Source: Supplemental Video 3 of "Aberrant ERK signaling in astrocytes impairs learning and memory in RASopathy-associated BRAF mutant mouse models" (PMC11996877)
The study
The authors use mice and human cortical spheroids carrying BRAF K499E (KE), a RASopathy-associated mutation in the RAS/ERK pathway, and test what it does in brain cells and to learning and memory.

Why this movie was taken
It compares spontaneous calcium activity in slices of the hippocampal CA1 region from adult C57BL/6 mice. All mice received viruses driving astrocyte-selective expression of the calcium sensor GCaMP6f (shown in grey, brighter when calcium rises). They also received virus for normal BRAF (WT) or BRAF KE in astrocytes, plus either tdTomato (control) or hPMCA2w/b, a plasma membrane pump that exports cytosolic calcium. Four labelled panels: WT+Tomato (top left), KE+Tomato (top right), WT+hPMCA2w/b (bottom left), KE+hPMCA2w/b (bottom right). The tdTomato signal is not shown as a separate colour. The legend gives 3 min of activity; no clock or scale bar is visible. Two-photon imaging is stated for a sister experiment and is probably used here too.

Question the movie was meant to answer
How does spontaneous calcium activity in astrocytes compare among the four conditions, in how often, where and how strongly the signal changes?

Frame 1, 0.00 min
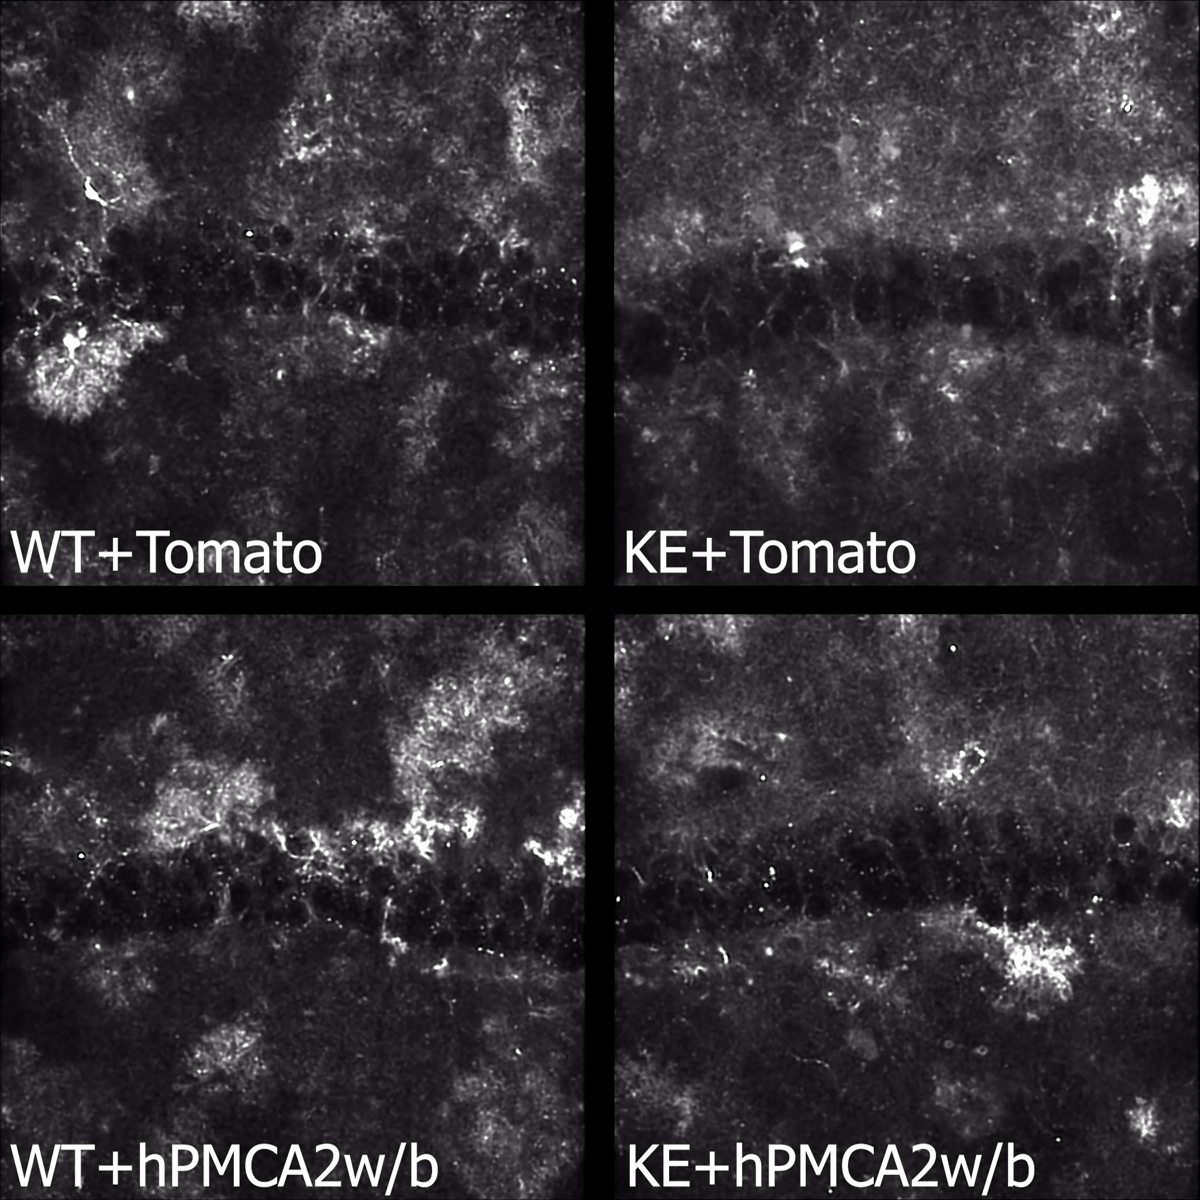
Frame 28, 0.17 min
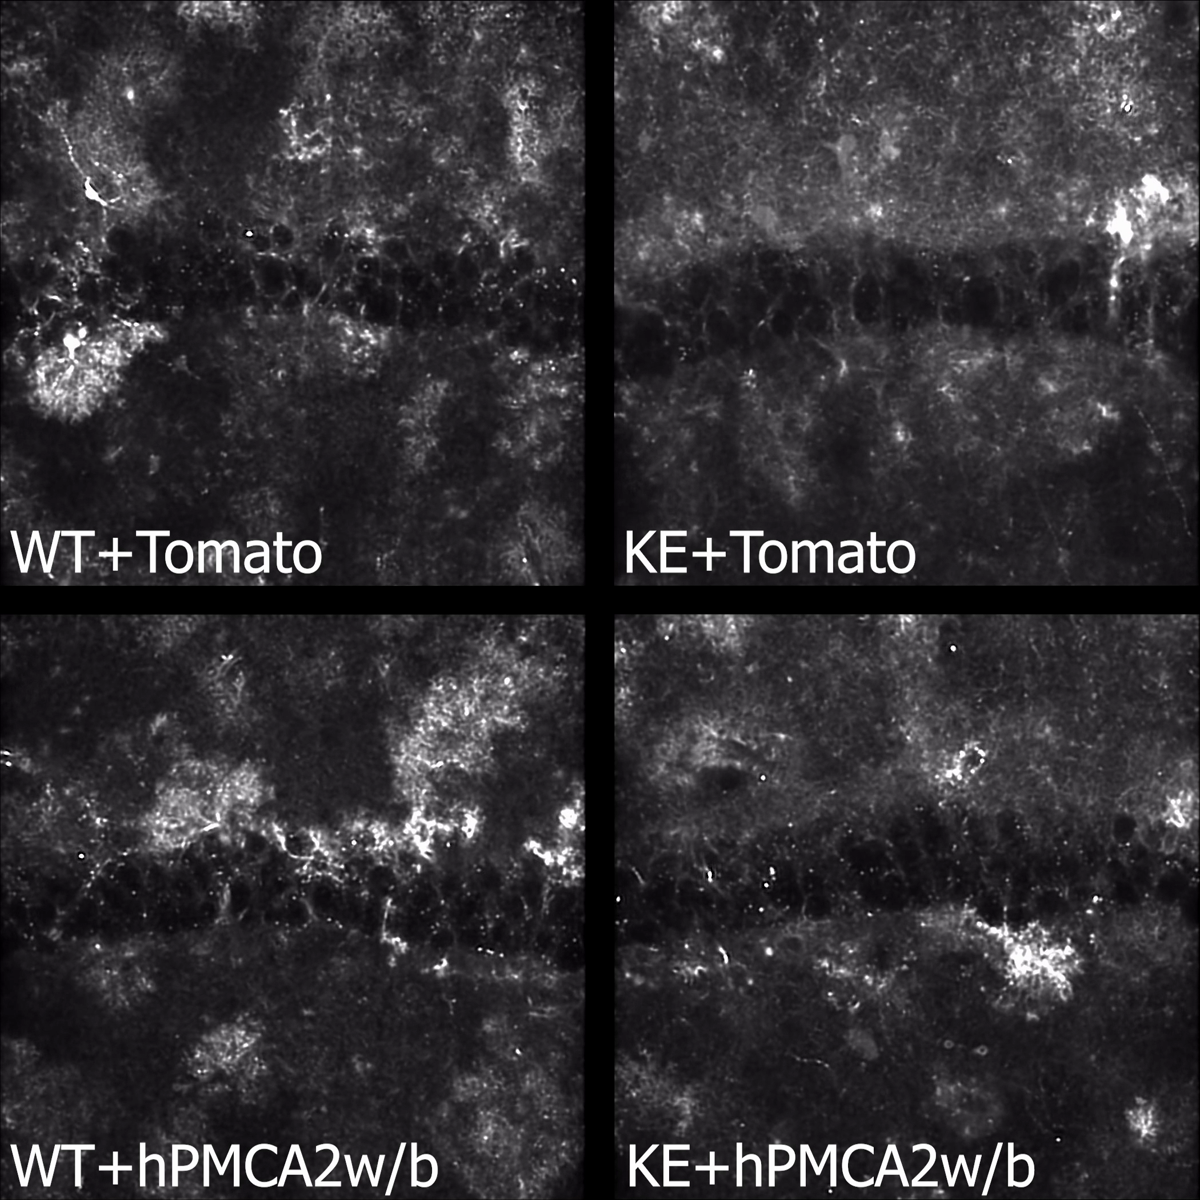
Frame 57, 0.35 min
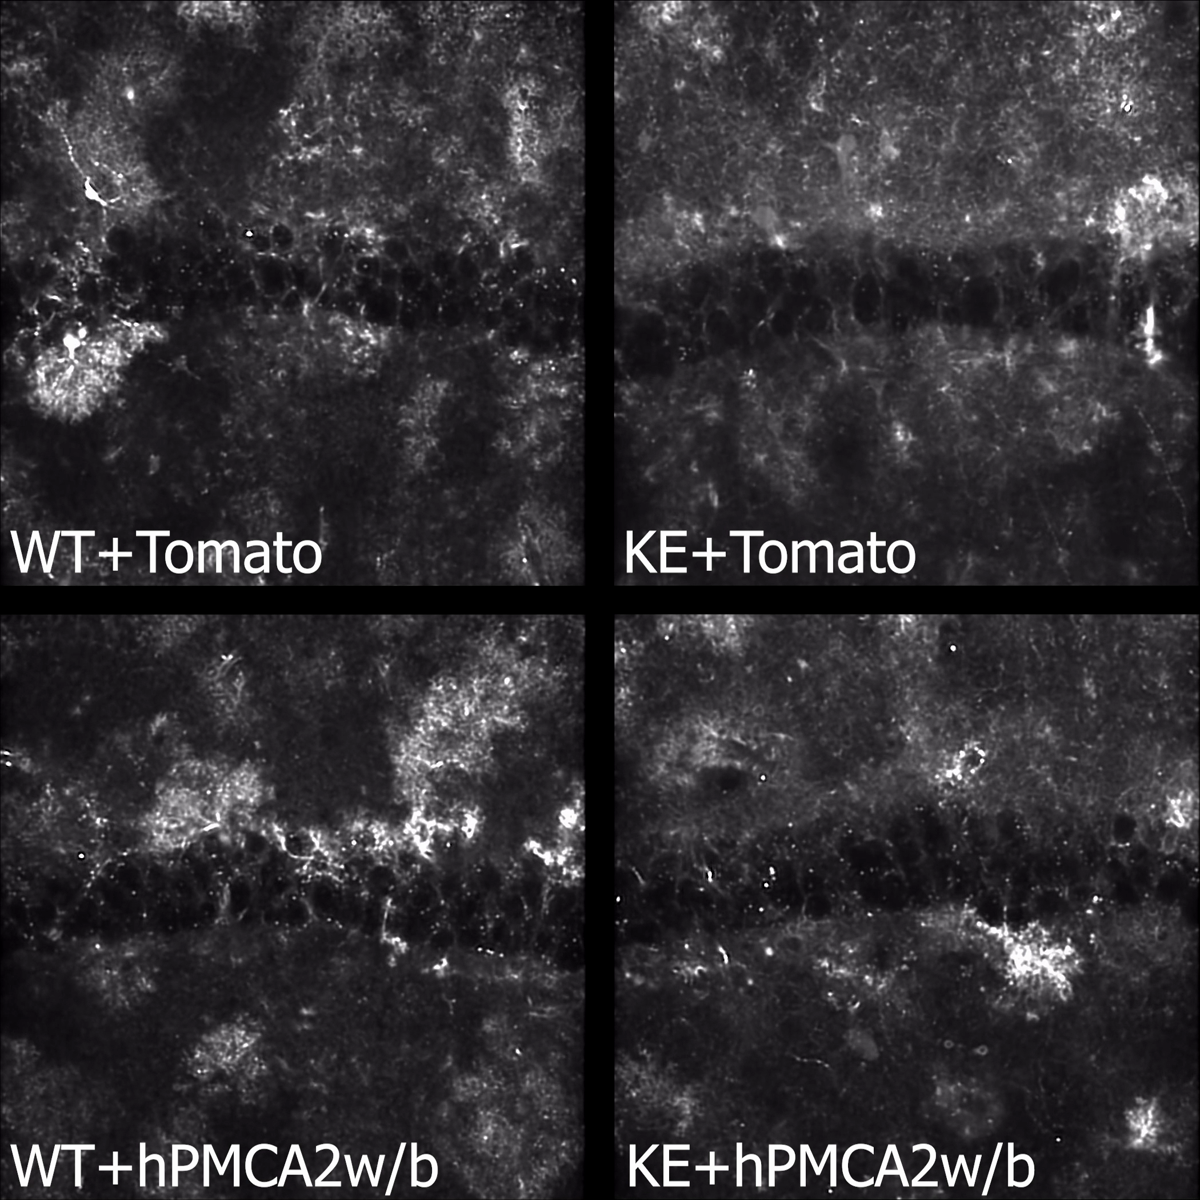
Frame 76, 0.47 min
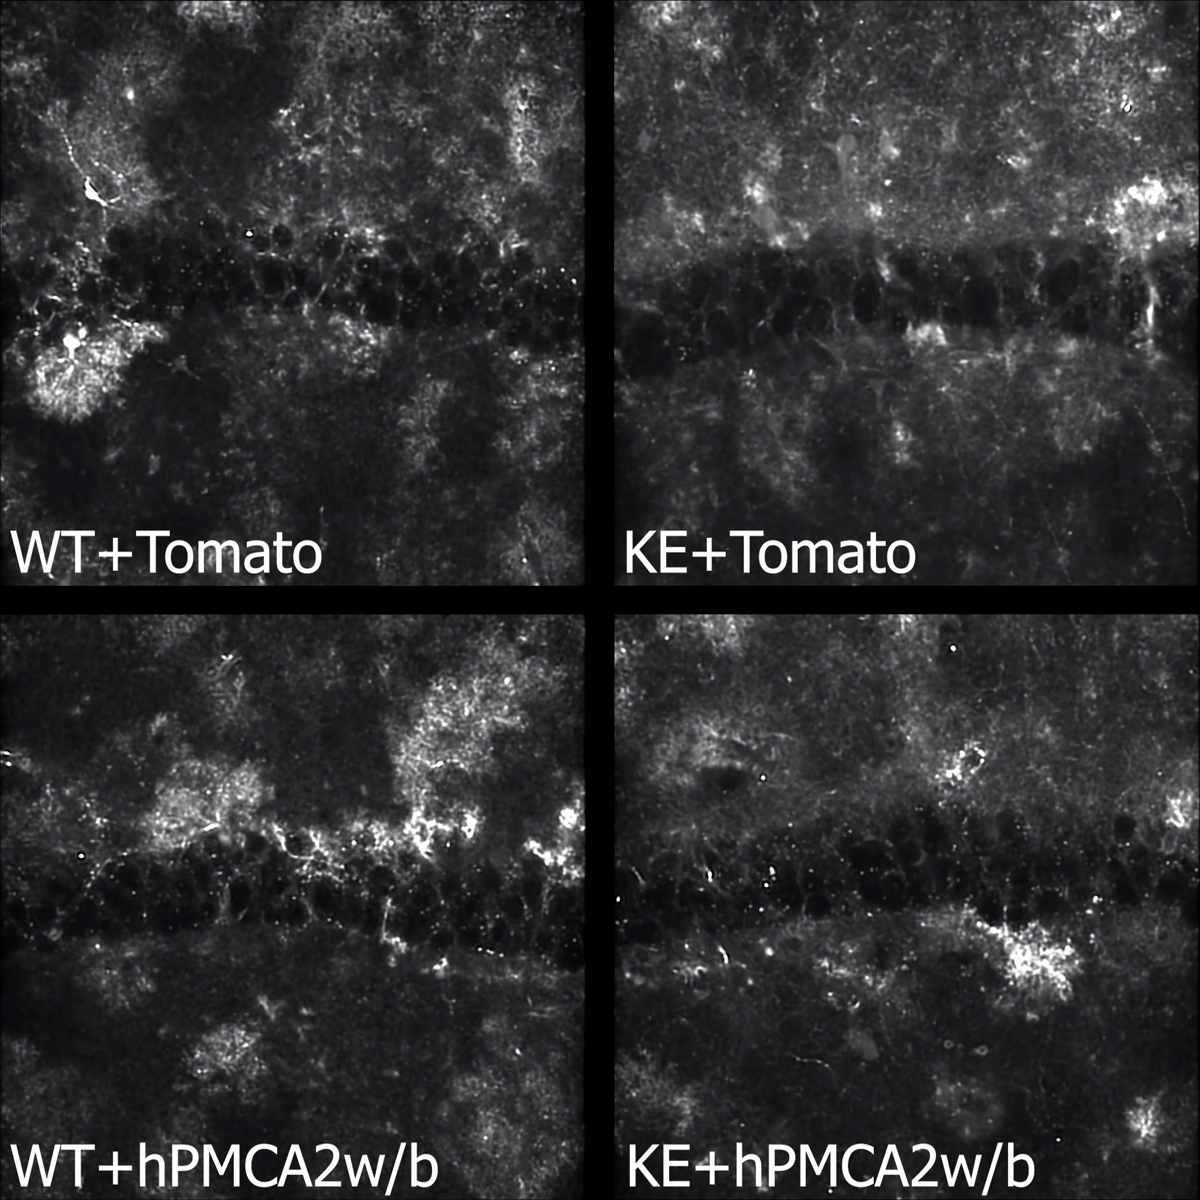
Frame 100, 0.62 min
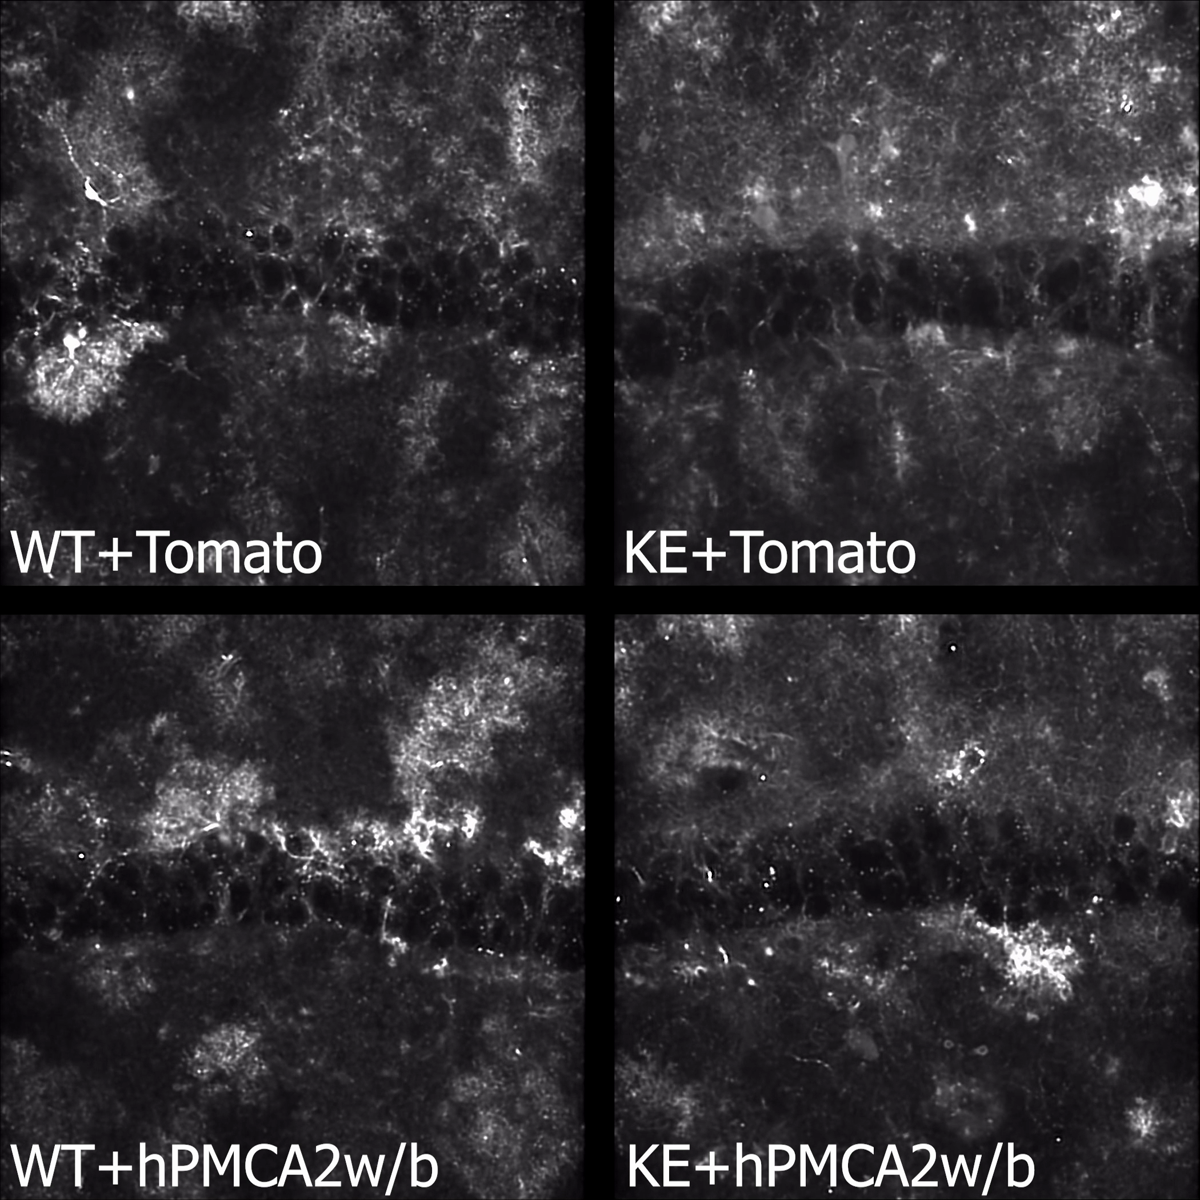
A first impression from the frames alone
Two distant astrocyte processes in the pyramidal layer fire as a pair about once a minute, with the same one leading. The notes treat these as unrelated local events. The short process away from the cluster is bright at 0.00 min, about 0.99-1.11 min and about 1.97-2.14 min, apparently at the same place. The cluster's layer-side process is bright at about 0.08-0.17, 1.03-1.19 and 2.06-2.14 min. The distant site is lit first each time, by a few seconds or more, though the first onset precedes the recording. The sites lie more than half a panel apart, and no front links them. Inference: they may share a slow drive, such as a population burst of the pyramidal cells they touch, an out-of-plane gap-junction wave, or similar store-refill periods that happen to be in phase. Three cycles at sites picked afterwards could be chance in so active a field.

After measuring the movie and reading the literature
Apparent paired astrocyte flashes fit chance coincidence
Two astrocyte spots about 160 micrometres apart did brighten within seconds of each other three times in three minutes, but the field flickers at so many places that finding one such match is not surprising.

Astrocytes in the mutant panel flicker at many places, each event lasting roughly ten to twenty seconds. The first reader saw a small process at the upper edge of the pyramidal layer and a process of the bright cell at the right edge fire together about once a minute, left first. What decides the matter is whether this beats chance after a search over many sites, and it does not clearly do so. The cause cannot be tested here: neurons were not recorded and there was no drug.

The close timing is real in 3 of 3 events. The left site peaks at 0, 64 and 125 s, the right at 5, 68 and 125 s. By half-rise the left leads in both measurable events, by 1.7 and 4.4 s; by peak it leads in 2 of 3, and the last decay is in the reverse order. The sites are about 160 µm apart, and drift or global brightness does not explain them.

The same structure repeats only on the left. The right footprints agree poorly (r 0.39-0.54): a long process, then a ring-like stub, then a smaller stub. Processes of the right-hand cell also fire without the left site near 96 and 22-26 s.

This is the only perfect three-for-three match among 342 distant pairs, but shifted data contain at least one in 69% of runs and jittered data in 36%. Events at 82 other sites do not gather at the pair times (35 against 33.9 expected). No moving band joins the sites. None of the 8 panels in the two other movies has an excess of matched pairs.

Some results lean the other way. Alone, the match would arise 0.28% of the time with random events; the panel's looser matches sit at the 95th percentile (6 against 3.3). A weak third site follows the same three times, and as many partners occur in only 6% of shifts. More correlated pairs than expected occur in all four panels, wild type included, which may reflect slow decline. The result depends on tolerance, and the test is weak for one pair.

The parts of the paper that I opened report area and peak counts per grid square, not timing between sites. The nearest study opened already found loose slow correlation between distant astrocytes in rat cortex. For this one pair in one slice I judge coincidence about 80% likely; a sparse hidden input remains possible.

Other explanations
1. Two sites with similar refill periods, in phase by luck (a form of chance, included in the 80%). For: left intervals 61-64 s; jitter that roughly keeps timing finds a match in 36% of runs. Against: the cluster side also fires at 96 s; 2 intervals cannot prove a period.
2. Shared slow drive, neuronal or neuromodulatory (about 10%). For: same layer edge; a weak third site (394,504) has events within 6 s of all three, and other moderate partners at r about 0.7 and lag -4 s are (460,87) and (440,169). Against: no excess of events at the pair times across 82 sites or 24 layer sites. A drive reaching only two or three sites is not excluded; neurons were not recorded.
3. Gap-junction or out-of-plane wave (about 5%). For: left rises first by 1.7 and 4.4 s. Against: on a straight line between the sites brightness rises are <=17 units over x 230-490, mostly <=7, against 73-122 at the sites, with no moving band. It would need about 36-94 µm/s with varying lag (inference). Paths outside the plane are untested.
4. Imaging artefact (<5%). Against: drift <=0.2 px, whole-panel trace lacks the pulses, footprints differ between events so frames are not looped.

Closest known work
Nearest opened: PMC387267 (passages): rat cortex in vivo, spontaneous astrocyte calcium; broad pairwise correlograms at 10-100 s scale, near and distant (>50 µm) pairs not different at baseline. Same: loose slow correlation between distant astrocytes. Differs: cortex, in vivo, many pairs, no fixed leader. What is left as new here is only the claim of a fixed, repeated leader-follower pair, and this movie does not establish it.
PMC11062919 (opened passages): focal transmitter release raised activity in other cortical astrocytes across a 300 µm field, sustained response needing Cx43, no visible wavefront. Differs: evoked, no repeated pair.
PMC8239356 (opened passages): analysis of intercellular waves in cultured astrocyte networks.
PMC4471369 (not opened; abstract): long-range astrocyte synchrony in seizure-like events. PMC3893197 (not opened; abstract): tetrodotoxin-resistant slow calcium oscillations in striatum.

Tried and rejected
Counting correlated pairs (r >= 0.7) exceeded shifted data in all four panels, WT included; not used as proof of coupling, since shifting breaks shared slow decline. The first detector missed the cluster side's opening event and dropped the pair; replaced by box-averaged traces. Even then automatic sites did not list the left-cluster pair; it was put in by hand as two regions. A check gave no output, probably a time-out. Near-pair matches exceeded chance in 2 panels of video 1 (p about 0.01 and 0.02), a partial natural positive control, but not in the main movie, where only 5 near pairs exist. Videos 1 and 2 decoded to about 464 frames by my threshold and were resampled to 180.

